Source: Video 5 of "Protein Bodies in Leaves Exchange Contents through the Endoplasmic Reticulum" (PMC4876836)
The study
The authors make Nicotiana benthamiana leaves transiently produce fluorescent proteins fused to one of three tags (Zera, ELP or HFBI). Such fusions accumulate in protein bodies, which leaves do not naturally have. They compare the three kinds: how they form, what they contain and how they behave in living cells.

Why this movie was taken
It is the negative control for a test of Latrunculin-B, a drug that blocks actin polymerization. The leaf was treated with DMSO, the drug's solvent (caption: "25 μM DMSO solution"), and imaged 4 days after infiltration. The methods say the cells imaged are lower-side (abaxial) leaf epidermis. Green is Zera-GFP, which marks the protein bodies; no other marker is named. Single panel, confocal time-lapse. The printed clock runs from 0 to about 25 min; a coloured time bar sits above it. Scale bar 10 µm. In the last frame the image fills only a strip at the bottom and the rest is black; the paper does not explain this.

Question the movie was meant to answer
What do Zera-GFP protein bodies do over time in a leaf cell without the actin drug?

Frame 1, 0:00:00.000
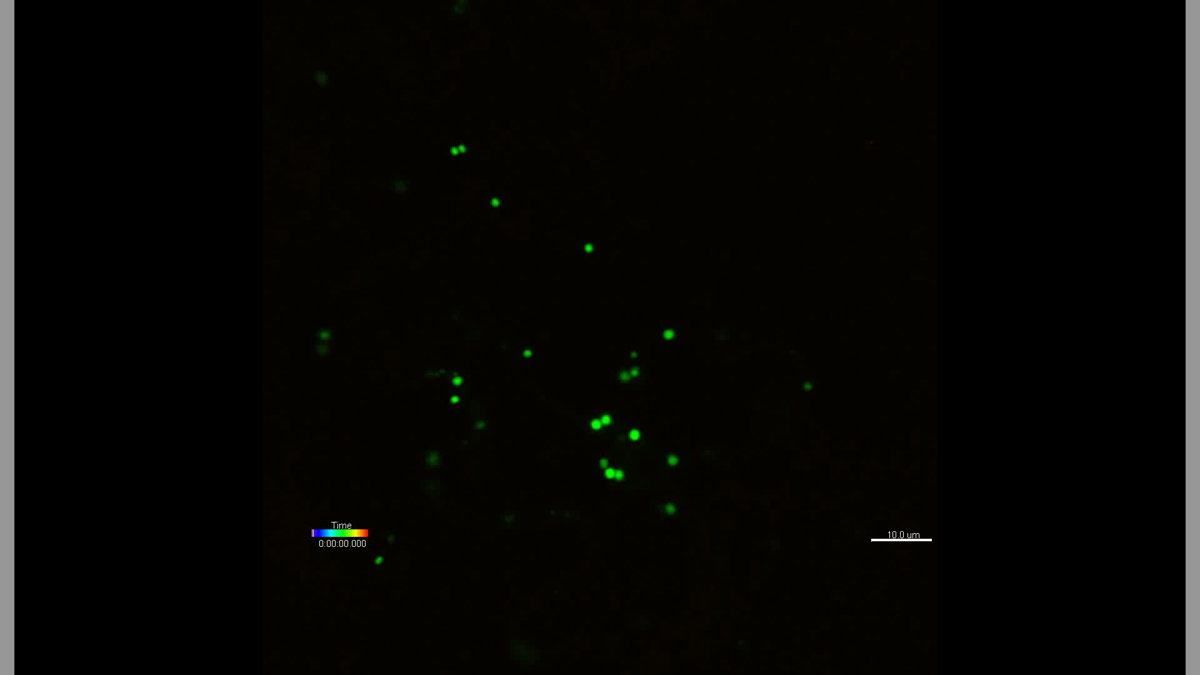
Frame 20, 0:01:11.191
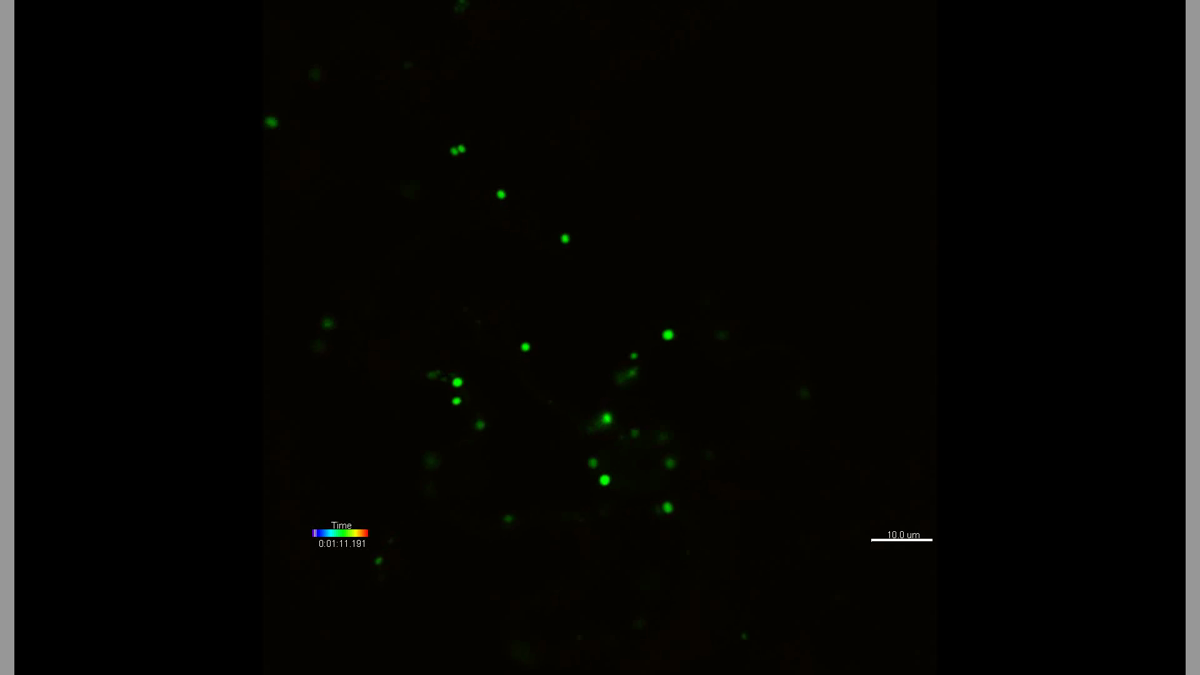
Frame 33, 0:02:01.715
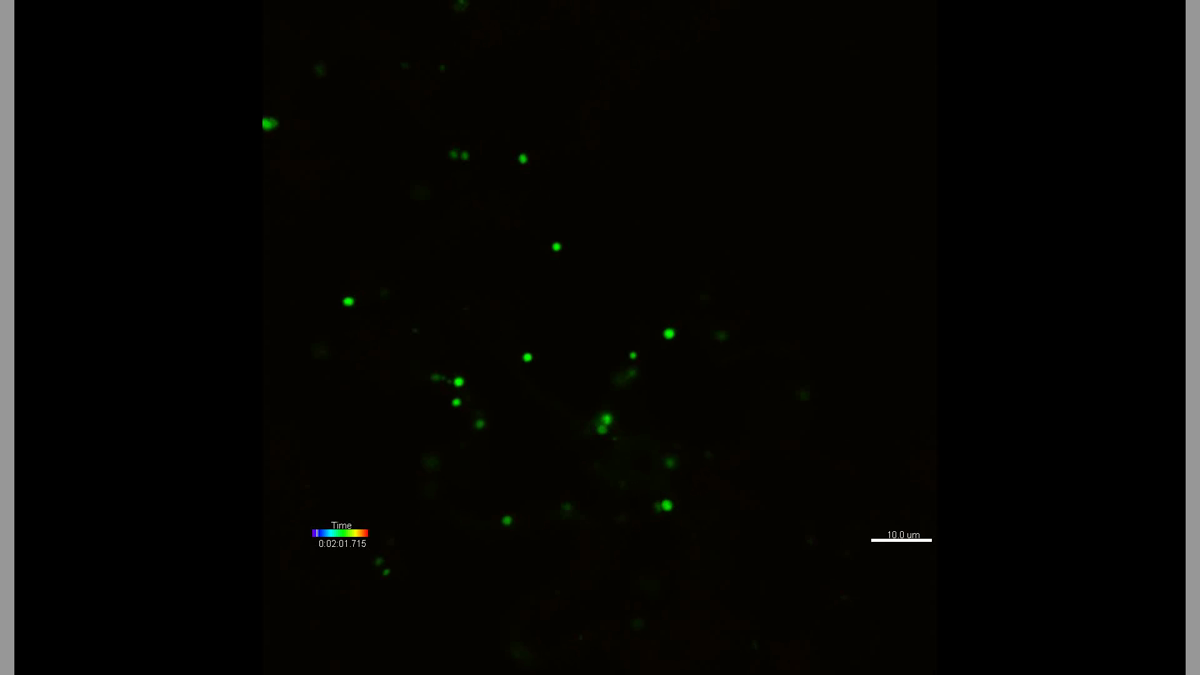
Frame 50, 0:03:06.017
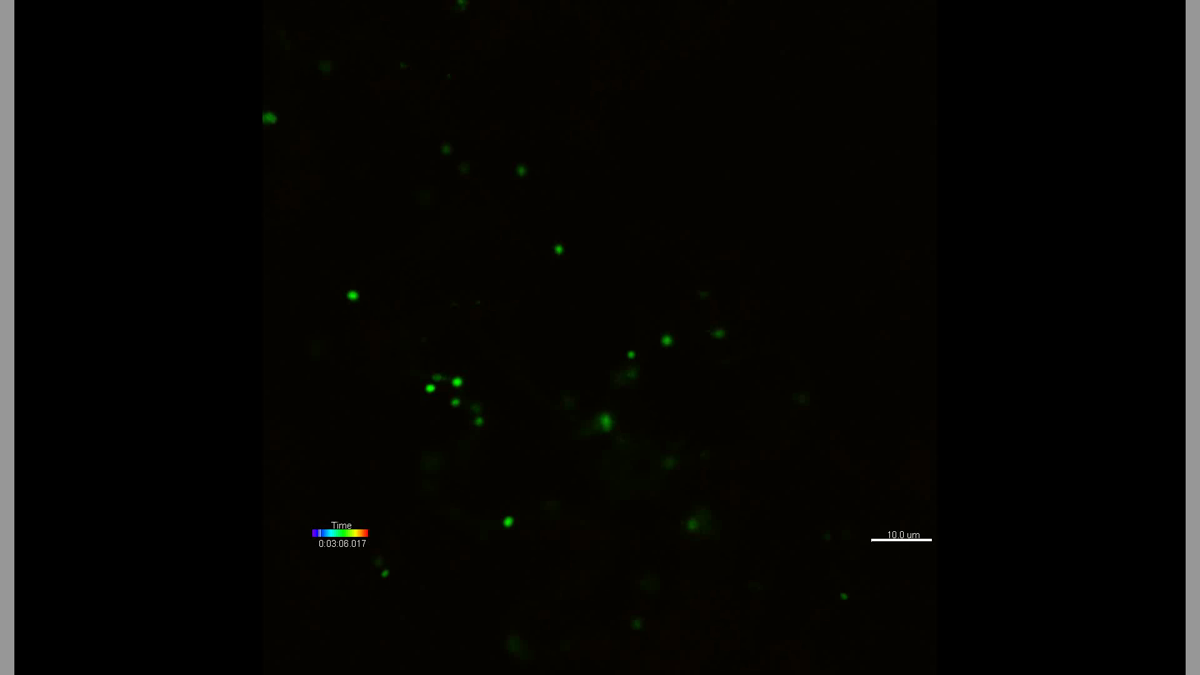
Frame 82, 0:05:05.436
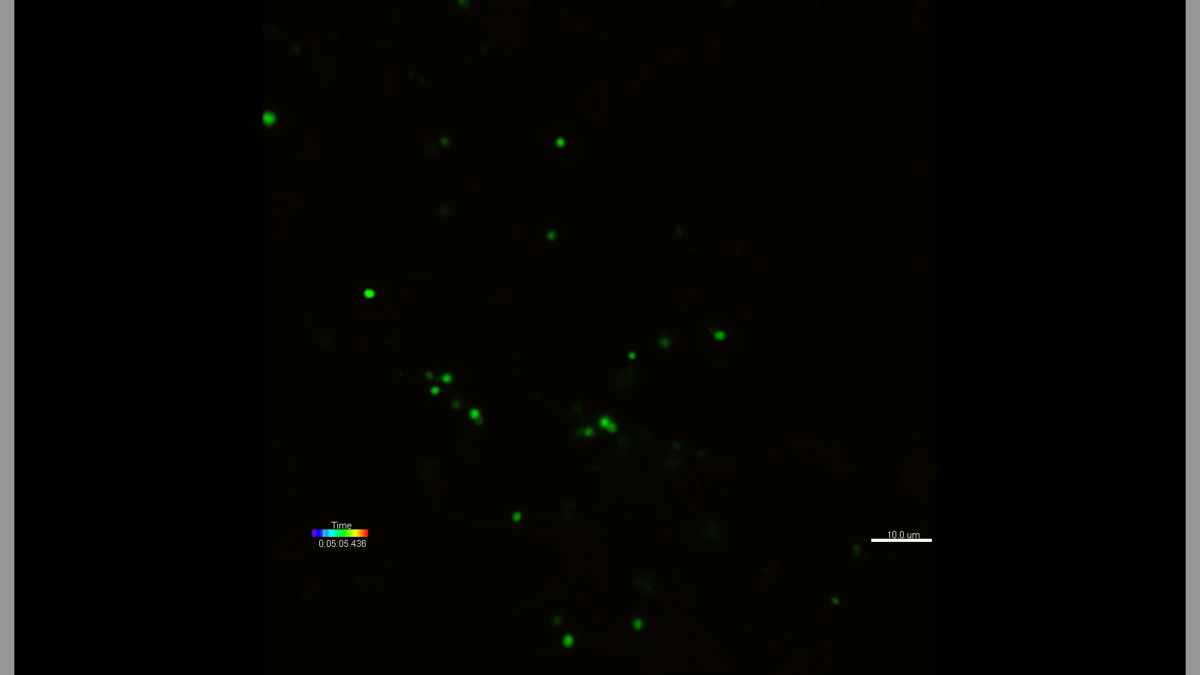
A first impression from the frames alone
Possible net gathering of protein bodies around the nucleus within 25 min. At the start the bodies are scattered, with several in the upper field and a left-hand group separated from the central group. By the last complete frame most sharp bodies form a connected arrangement at the centre. The left group has been replaced by a string closer to the centre, one body reaches the centre from the left at 11:08, and others move upward from the bottom after 13:00. The notes describe individual journeys but not a net redistribution. Inference: the nuclear pocket or converging strands may trap bodies, so even intermittent transport yields accumulation. It is not simply inward, because the two fastest runners do not head to this region, and focus changes may hide bodies elsewhere.

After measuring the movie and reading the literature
Central gathering of protein bodies mostly reflects focus drift
In one 25-minute movie of a leaf cell, glowing protein bodies seem to collect at the centre, but the centre ends with about as many sharp bodies as it began with; the picture changes mainly because outlying bodies go out of focus as the optical slice shifts.

The test that would settle this, a whole-cell z-stack with a nuclear marker in several cells, does not exist. What follows concerns one field in one movie.

The first reader saw bodies collect around the probable nucleus. Within the imaged plane the share of sharp bodies inside 20 µm of the hub does rise, from 0.47 to 0.81. The counts tell a different story. The centre holds 11.8 bodies per frame at the start, 3.8 by minute 3 and 13.4 at the end; for the sharpest bodies the values are 9.6, 2.9 and 8.4. Outside, the count falls from 9.9 to 3.1. Against the start, then, the centre has barely gained; the outskirts have emptied.

They emptied largely by defocus. Of 28 outer tracks that faded, 26 broadened as they dimmed (p=6e-6), and they did not drift inward: nine moved outward, four inward. The faint red background, measured only where no body ever passed, loses its resemblance to the opening frames (correlation 1.00 to 0.17) with almost no sideways shift. I infer an axial drift, probably deeper, since chloroplast-like patches grow. The haze read as a nucleus fades too, so the reference is lost. Once the plane settles, the central count is flat (frames 281-399). In the Latrunculin-B movie background and bodies both stay put (0.956), which cannot separate actin from focus.

Several results go against me. The centre's refilling by about 9.6 bodies after minute 3 is not explained body by body. Sixteen inner tracks brightened nearly in place, but their broadening when dim is not significant (p=0.27), and 9 of the 16 final central tracks began beside another or just-lost track. Step-to-step plane change does not predict central share (rho 0.17, p=0.52). Two long inward runs are real, and tracked crossings of 20 µm are three in, none out, though one in and two out at 12 µm. My tracker broke off one run midway, so inward counts are minima. Over 99 tracks there is no inward bias (20 in, 18 out, p=0.90).

The source paper says only that the bodies move and the drug stops them, and its Fig. 8 legend says the drug kept bodies in one focal plane. The nearest paper, Conley 2009, already shows ELP bodies gathered around the nucleus, in a focus series, and movement 'without a final destination'. Nuclear clustering is therefore known; migration towards it is not shown here. I judge the gathering mostly a focus artefact (about 75%), with about 10% for modest real capture.

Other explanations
1. True net trapping at the nucleus (about 10%). For: 3 of 3 crossings at 20 µm are inward; two long inward runs; the centre refills by about 9.6 bodies after minute 3. Against: versus the start the net gain is only 1.6 bodies, or -1.2 for the sharpest; crossings are 1 in, 2 out at 12 µm; 15 of 16 final central tracks began inside. The tracker broke off the left run at frame 174, midway, so inward counts are minima.
2. Bodies themselves moving in z between cortical and deeper cytoplasm (about 13% as main cause; surely a contributor). For: gives the same dimming and broadening; 10 of 28 fading tracks moved >5 µm. Against as sole cause: the body-free background changes too.
3. Bleaching or display scaling (<2%). Against: summed signal rises and falls (279, 215, 344, 243 thousand).
4. Lateral drift (<2%). Against: shifts are tiny.

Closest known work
PMC3224952 (Conley 2009), opened by passages, is nearest. Same: ELP bodies in N. benthamiana epidermis move stop-and-go on actin and are usually clustered; its Movie S3 is titled 'The protein bodies compactly gather in the cytoplasmic space surrounding the cell's nucleus'. It says they move 'without a final destination'. Differs: ELP, not Zera; S3 steps through focus and shows location, not arrival over time. What would be new is net arrival of Zera bodies over time, which is not established here.
PMC3659085 (tobacco, ELP and HFBI), opened by passages: PBs mostly mobile; no nuclear gathering in passages found.
PMC13680970, opened, no match for nuclear or clustering terms.
PMC10632781 (chloroplasts clustering at the nucleus), search abstract only: a different organelle and trigger.

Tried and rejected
Other thresholds and centres: same trend in share. Visible haze shrinking to the centre: its mean radius barely changes (35-40 µm), its share at 10-20 µm rises 0.32 to 0.47, and at 30-45 µm it goes 0.15, up to 0.25, back to 0.16 (green), so it explains little by itself. Bleed-through into red: removed with body-free pixels; plane change stays. Lateral drift: rejected. Step-to-step link between plane and central share: not found (rho 0.17, p=0.52). Refocusing as the proven source of inner brightening: not supported (p=0.27). Tracker check on two known runs: the bottom run is recovered in pieces (tracks 40, 68), the left run breaks at frame 174.

